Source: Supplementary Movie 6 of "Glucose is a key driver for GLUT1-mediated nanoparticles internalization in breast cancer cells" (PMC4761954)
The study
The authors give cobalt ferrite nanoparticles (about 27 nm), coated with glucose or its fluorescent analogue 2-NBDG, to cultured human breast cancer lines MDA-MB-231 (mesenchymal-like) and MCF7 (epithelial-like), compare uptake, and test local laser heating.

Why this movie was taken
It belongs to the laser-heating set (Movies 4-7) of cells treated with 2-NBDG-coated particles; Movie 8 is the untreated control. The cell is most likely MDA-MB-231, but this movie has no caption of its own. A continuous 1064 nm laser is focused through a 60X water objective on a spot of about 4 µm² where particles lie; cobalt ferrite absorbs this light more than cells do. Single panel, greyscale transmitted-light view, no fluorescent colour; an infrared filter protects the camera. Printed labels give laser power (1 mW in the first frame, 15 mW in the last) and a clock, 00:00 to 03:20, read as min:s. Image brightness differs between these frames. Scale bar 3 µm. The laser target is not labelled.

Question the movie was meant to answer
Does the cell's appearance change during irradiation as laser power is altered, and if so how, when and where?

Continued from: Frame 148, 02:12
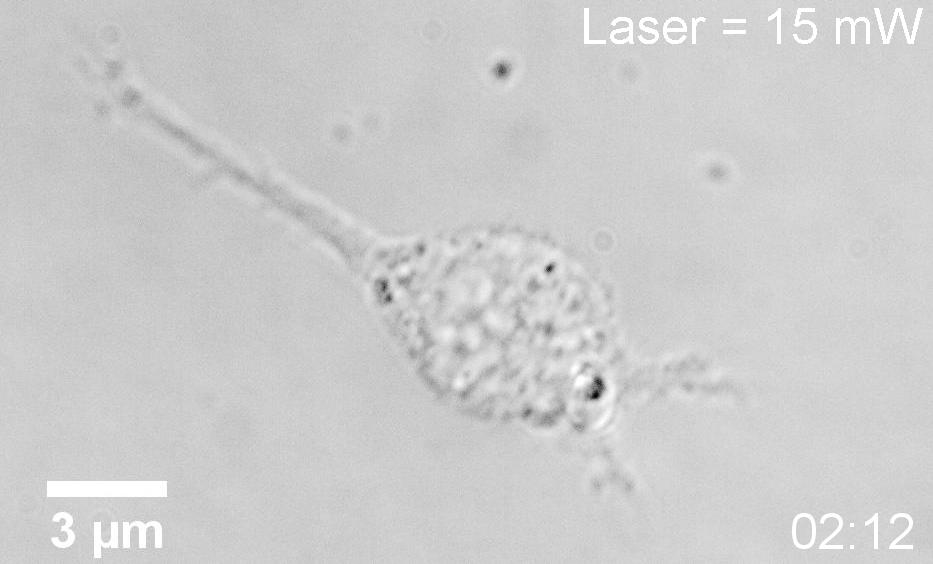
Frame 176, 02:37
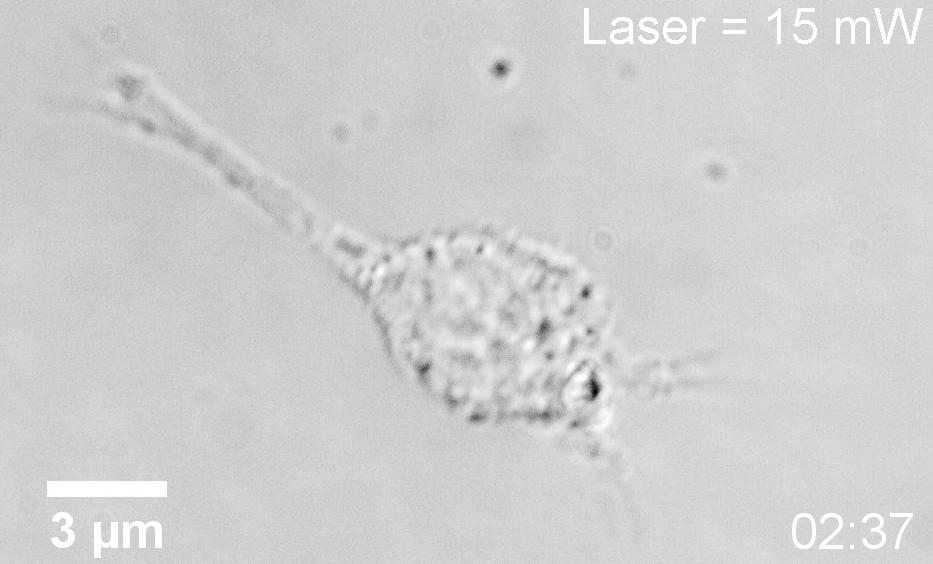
The cell is probably rounding up, with cytoplasm leaving its thinner protrusions, so my earlier guess of early rounding gains support. Both short extensions shrink to fine, straight fibres, most visibly from about 02:24. These resemble retraction fibres, the membrane tethers left at adhesions when a cell edge withdraws; in other cells, partial loss of adhesion in interphase triggers actomyosin remodelling, rounding and such fibres (PMC10165398). The body outline becomes smoother and more convex, as cortical contraction or weaker adhesion could produce, while granules change fastest between about 02:22 and 02:26. Outside specks hold nearly constant, although a small focus shift may still contribute.

The long process responds in the same few seconds, more than 10 µm from the target: its frayed tip compacts, long straight fibres appear beyond it, and its base narrows beside a dark patch. The main granular tip itself hardly moves, so some adhesions probably hold.

The irradiated cluster keeps its dark, one-sided mass. The response has therefore spread beyond the focus without clear blebs; heat-induced stress signalling or cytoskeletal change could explain this, but spontaneous retraction remains possible.

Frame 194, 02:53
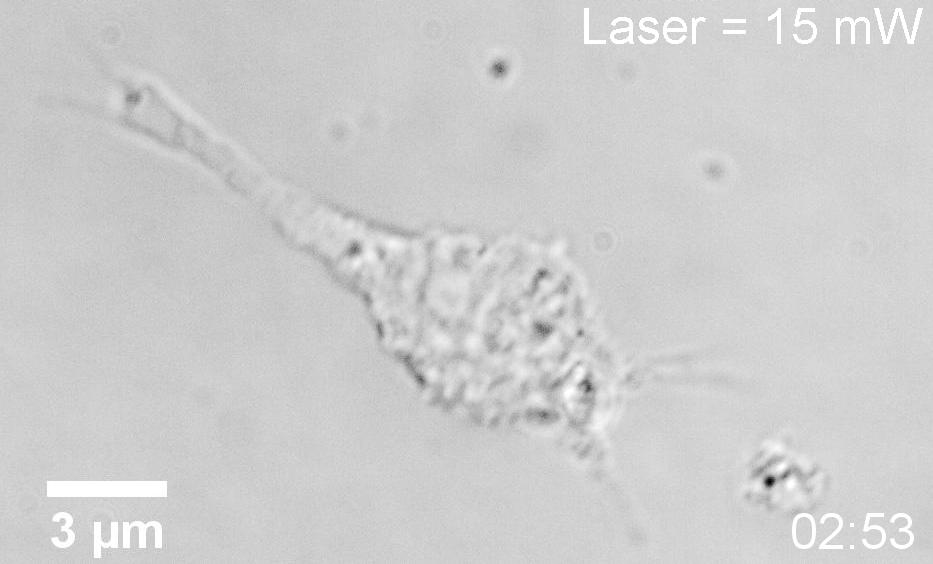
The cell is not simply rounding up: its cytoplasm now seems to be redistributed toward the long process, so my claim that cytoplasm was draining into the body does not hold for this interval. From about 02:42 the process base widens, and the swelling spreads roughly 2-3 µm along it while the shoulder above the target pulls in slightly. Uneven cortical contraction could push cytoplasm this way, although spreading along remaining adhesions is possible.

The smooth body edge becomes knobbly, and a small round bulge appears on the side away from the substrate fibres' roots around 02:42-02:45, then is no longer distinct. It may be a brief bleb, where membrane lifts from a weakened cortex, but a passing particle is not excluded. Outside specks barely change, so focus alone explains this poorly.

A curved boundary around a pale rounded structure, probably nuclear envelope and nucleolus, becomes clearer. The irradiated cluster elongates and its dark mass loosens. The short extensions remain thin fibres. The granular clump appearing outside by 02:53 has no visible origin in this cell.

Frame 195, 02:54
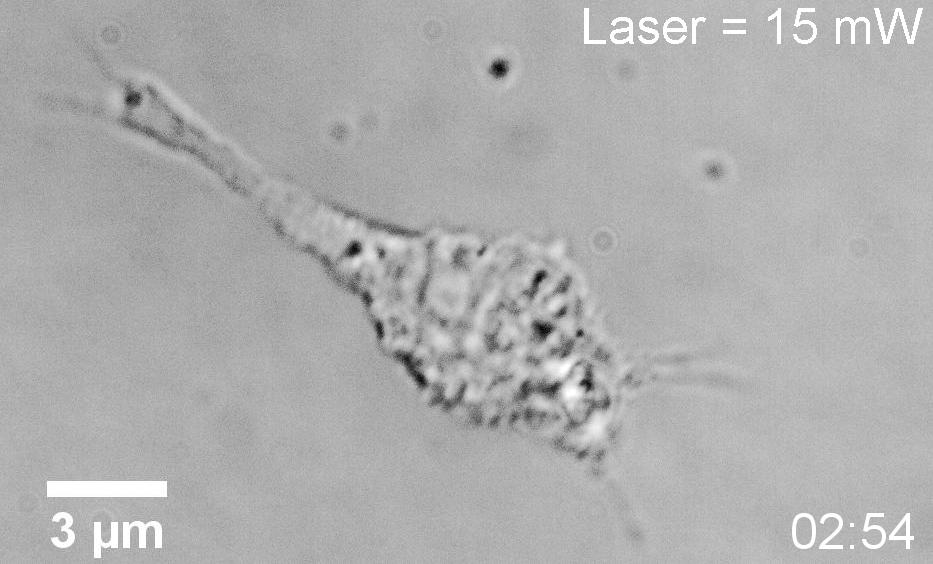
The cell holds its shape over this second, and any real change is confined to the irradiated end. The whole view darkens and gains contrast, so the blacker granules, body edge and probable nuclear envelope mark structures already present at 02:53, not sudden condensation or damage. The widened process base, its frayed tip and the thin fibres left by the short extensions stay in place, so the remaining adhesions still hold and no new bleb forms.

Around the target, however, the flat dark body beside the cluster takes on a branched, patchy pattern, and bright areas spread from the nuclear side of the cluster to the root of the lower fibre. These bright areas arrive in the same instant as the imaging change and are probably scattered laser light becoming visible, which would make the granules between them look newly divided. Heated or optically trapped vesicles may be shifting as well, but this frame cannot separate the two.

The granular clump outside disappears within the same second, so it was probably unattached, floating material. It may have left the focal plane or view; drift over the irradiated end, which could mimic the local change, cannot be excluded.

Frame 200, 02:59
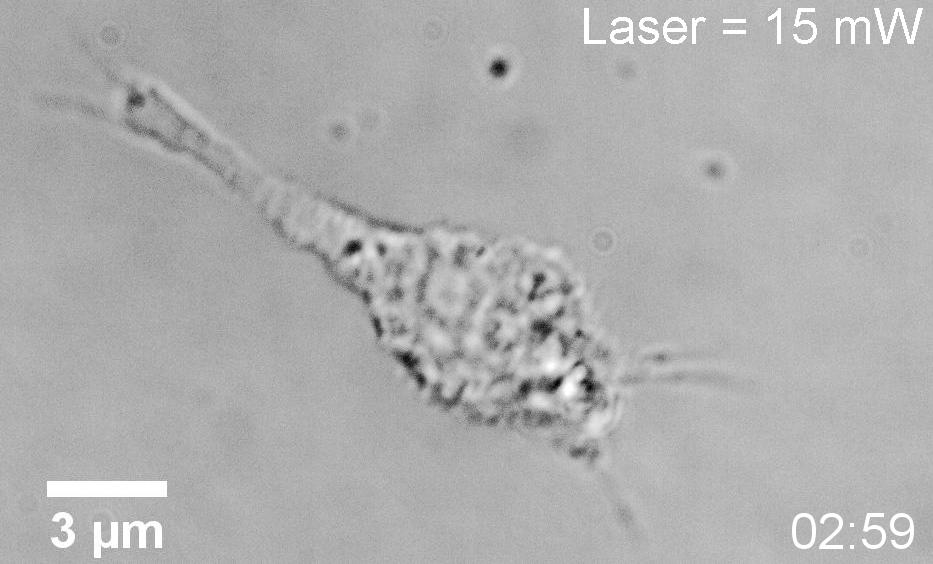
The cell's irradiated end rearranges for about three seconds at 15 mW and then steadies, while the body and its remaining attachments stay nearly fixed. Within the target cluster, the open, dark-rimmed ring around a granule gives way to an irregular bright centre by about 02:57, and the dark material on its nuclear side gathers into a compact bar touching it; both then persist. The bright centre and the bright area beside the bar probably include scattered laser light, so part of the bar's sharpness is contrast. A changing pattern under steady power still implies that refractile material at the focus moved. Outside specks stay steady and the floating clump does not return, so the drifting debris I raised earlier is a less likely explanation. Dense vesicles may be packing together under optical force or heat, but the movie cannot show whether any rupture or fuse.

Nearby, the small knob at the root of the lower fibre withdraws into the body by 02:56, and a dark bead becomes distinct on the upper fibre. This probably reflects the last cytoplasm redistributing in and around retraction fibres, although fibre sway could contribute. The probable nuclear envelope and widened process base hold their positions, and no clear bleb forms, so the faster activity remains near the target.

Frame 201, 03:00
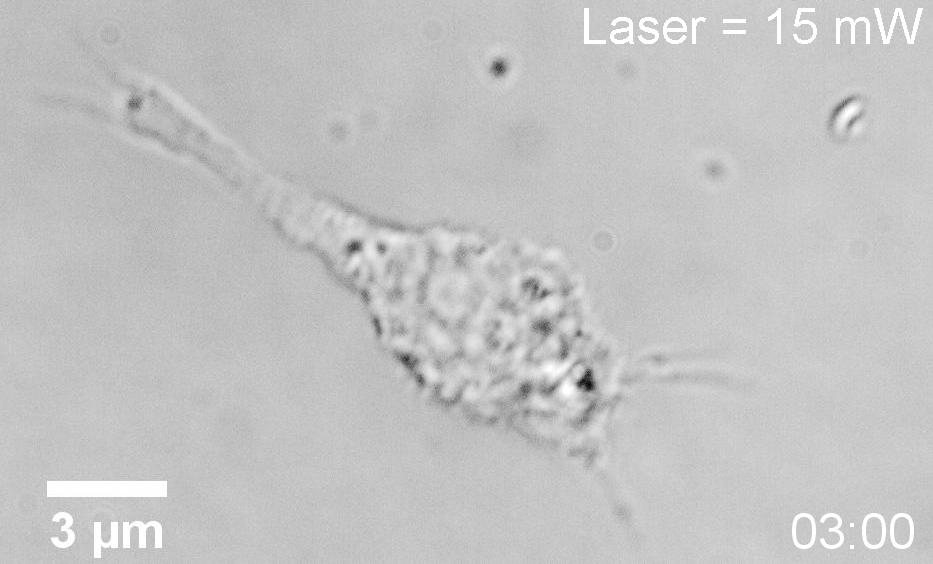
The cell's irradiated end looks different within about a second at 15 mW, while the rest of the cell holds still. The dark bar I described on the nuclear side of the target fades, and the densest material is now a compact wedge on the side facing the short extensions. The view brightens, contrast falls and the scattered light beside the bar halves in the same step, so some of this is lighting. The pattern at the target nevertheless changes more than that of granules elsewhere, which fits loosely held vesicles jostled by heat or optical force; fusion or rupture is not shown.

Next to the target, a patch of granular margin becomes a smooth, pale area roughly 1 µm across, bounded by a thin curved line. Membrane may be lifting from a weakened cortex as an early bleb, or granules may simply have moved away. The lower contrast could also hide them, so persistence is needed to confirm this.

The probable nuclear envelope, long process and thin fibres stay in place, suggesting that the remaining adhesions hold. The refractile body appearing well outside is probably floating material, with no visible origin in this cell.

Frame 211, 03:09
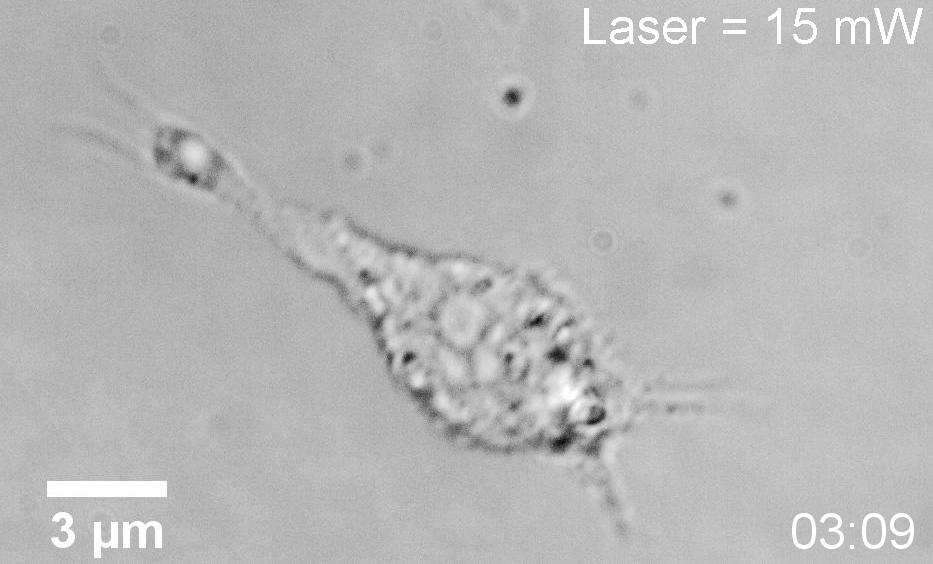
The cell is probably drawing its long process in a little further while keeping the tip tethered. The cell and nearby specks shift together between 03:01 and 03:02, so the stage was moved, but measured against those specks the tip ends up about half a micrometre closer to the body. Its fine fibres stay put, as retraction fibres held by adhesions would. The lower short fibre, a thin strand with one bead at 03:01, becomes a thicker, beaded stub by 03:02 and stays so, as if cytoplasm had re-entered it. Granules throughout the cell also change in that one step, so refocusing or a brief gap in the recording may exaggerate both.

The compact body with a bright centre that appears at the tip by 03:09 is probably floating material: a refractile object was drifting toward that spot at 03:06-03:07. A sudden vacuole in the tip is less likely.

At the irradiated end, the pale patch I considered an early bleb is replaced by dark granules by 03:01, so that reading is not supported. The stage move shifts the beam about 0.8 µm across the cell, roughly half a micrometre of it toward the nucleus. The bright area stays with the beam's position and does not travel with the cell, so it is mostly scattered laser light. The dense wedge becomes a dark-rimmed ring, but the rest of the body then stays nearly steady, with no clear blebs.

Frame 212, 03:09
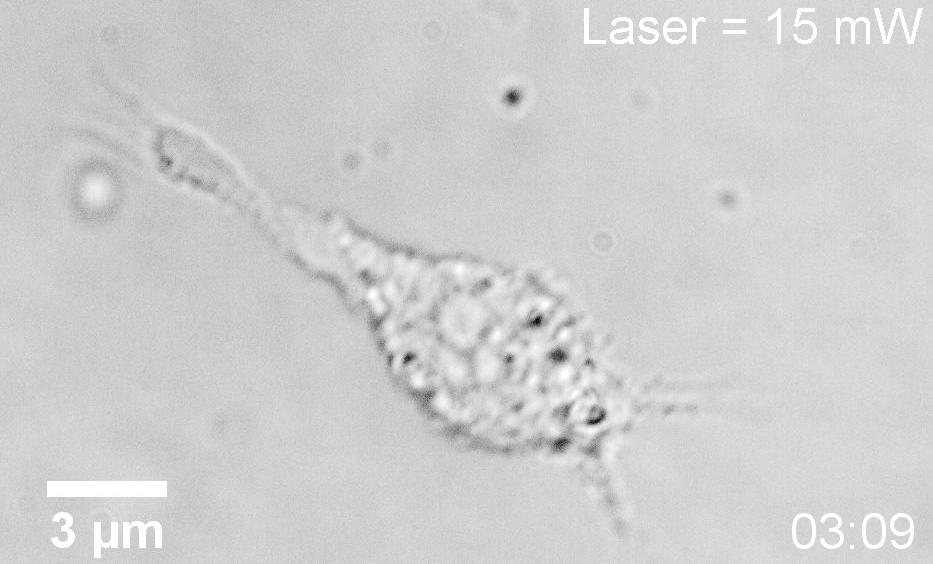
The cell itself barely changes within this second. The bright-centred body leaves the tip of the long process and now sits about 2.6 µm away in the medium, which supports floating material over a vacuole or expelled vesicle. The tip underneath is intact and pale, with small dark granules along one edge, and its fibres keep their positions, so their adhesions still appear to hold.

At the irradiated end, the intense bright area on the nuclear side of the ring disappears although neighbouring granules and outside specks stay put. The brighter exposure cannot easily explain that loss. It was probably residual laser light, now blocked, reduced or filtered while the label remains at 15 mW, although transient refractile material is possible. The dark-rimmed ring persists without that glare, so it is probably a real vesicle or vesicle cluster. The probable nuclear structures and body outline match the previous view, with no new bleb, swelling or collapse.

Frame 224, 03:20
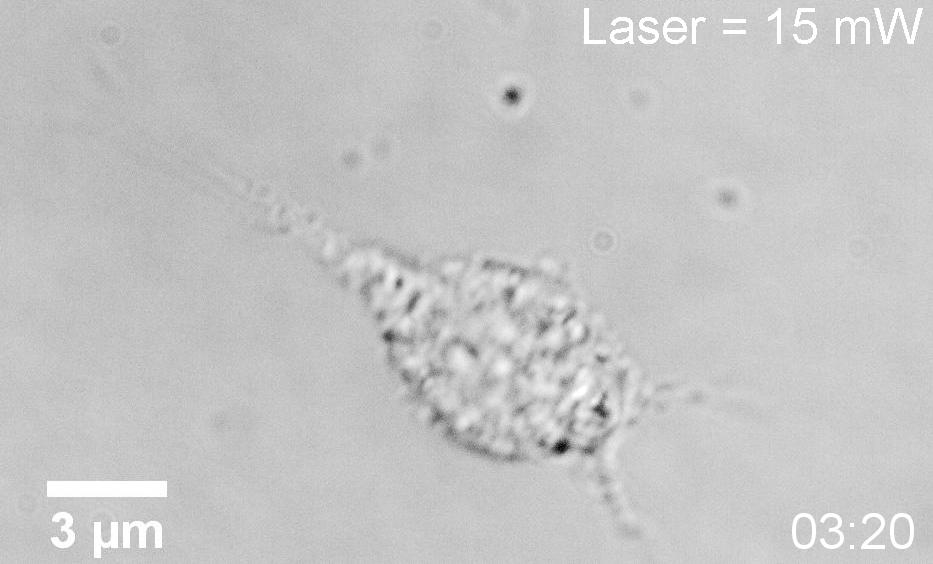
The cell keeps retracting its long process, and the retraction speeds up. Until 03:19 the granular tip narrows and moves about 1 µm toward the body, faster in the second half of the interval than in the first. Two dark granules inside it slide roughly 1.5 µm the same way, outrunning the tip, so its contents are moving back toward the body, where dark granules become prominent at the process base and near the nucleus. Its trailing fibres stay put, as retraction fibres would. The beaded stub of the lower extension also shortens by about 0.7 µm.

By 03:20 the tip's broad outline is gone: a thin, beaded strand remains, its thicker part ending roughly 2 µm closer to the body, with faint fibres beyond. The body has a knobbly edge, though no distinct bleb forms. Loss of tip adhesions under cortical tension could explain this. However, granules throughout the cell change in this last step far more than in the preceding ten seconds, and the lower stub is suddenly long again, although outside specks hardly change. The recording therefore probably skips here, so the last step gives no speed and need not have been abrupt.

At the target, the dark-rimmed ring breaks into irregular pieces beside a bright patch, possibly laser light. Retraction is clear overall, but heating as its cause, and cell death, remain unproven.

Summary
The cell's shape depends on a balance: a contractile actin cortex pulls inward, while adhesions and the cytoskeleton hold its processes out. Absorbed laser light could upset this balance through heating, if endocytosed particles lie at the target. Water alone would warm by well under 1 °C at 15 mW (1-4 °C per 100 mW in optical traps, PMC5700206), so damaging heat would need such an absorber.

The cell looked intact at 1 mW (from 00:00). Scattered light hid most of it at 5-10 mW, but its architecture was preserved at 00:39, with some granules at the target rearranged. At 15 mW, from 00:41, granules there moved again by 00:47-00:50 and 01:02-01:06, probably as dense vesicles shifted under heat or optical force.

The lower extension's forked tip drew back between 01:31 and 01:44, and the short extensions withdrew further by 02:12. At about 02:22-02:26 granules shifted faster, the extensions became thin fibres and the far process compacted. The process base widened after 02:42, probably as cytoplasm redistributed, and its tip then retracted with increasing speed, about 1 µm between 03:09 and 03:19. At 03:20 only a beaded strand remained, but the recording probably skips just before. Cortical contraction, weakening adhesions or both could produce this retraction. I saw one possible brief bleb (02:42-02:46), but no sustained blebbing, lysis or proven death.

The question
The movie answers this partly. The cell's appearance clearly changes during irradiation: local granule rearrangement at 15 mW (00:50, 01:06), then withdrawal of the short extensions and a reshaped long process (02:54), and finally a largely retracted process (03:20). The 00:00 frame is the baseline at 1 mW.

Dependence on power is unclear. Glare hides the cell at 5-10 mW, power only rises, and the large changes come about a minute or more into constant 15 mW, so exposure time and power cannot be separated. Focus, contrast and scattered laser light also affect the target's look, most of all from 02:54 to 03:09. Lengths follow the printed bar, which probably understates them about twofold.

The paper's other movies help a little. The untreated control (Movie 8) keeps its outline for about two and a half minutes at 15 mW. Among treated cells, one also retracts a long process and leaves fibres (Movie 4), one forms pale blebs late (Movie 5), and one keeps its processes (Movie 7). This favours a particle effect but does not prove it: cells differ in shape and exposure, and there is one control.

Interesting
1. Retraction appears first near the target and later in the long process, more than 10 µm away by the scale bar. Stress signalling or a mechanical change might spread through the cell. The order is fairly clear; the cause is not. In other cells, partial adhesion loss triggers actomyosin-driven rounding downstream of ROCK (PMC10165398). Imaging calcium and RhoA activity, with ROCK inhibition and beam placement at either end, would test it.

2. The process base widens before the tip retracts, and granules inside the tip slide back faster than the tip itself. Cortical contraction could push cytoplasm into the base, and loss of actin support could leave a tense membrane tube. I am fairly sure of the widening and the retraction, less sure of the final beading. Labelled actin, membrane and adhesions at locked focus, with tension measurements, would test it.

3. Target granules pack and loosen repeatedly within seconds. This suggests loosely held vesicles more than irreversible coagulation. The early changes (00:47-01:06) are the firmest, because granules elsewhere hardly changed; those after 02:54 are mixed with laser light. Lysosome labelling, 2-NBDG imaging, a local temperature probe and laser on-off cycles, compared with particle-free cells, could separate trapping, heating and ordinary transport.

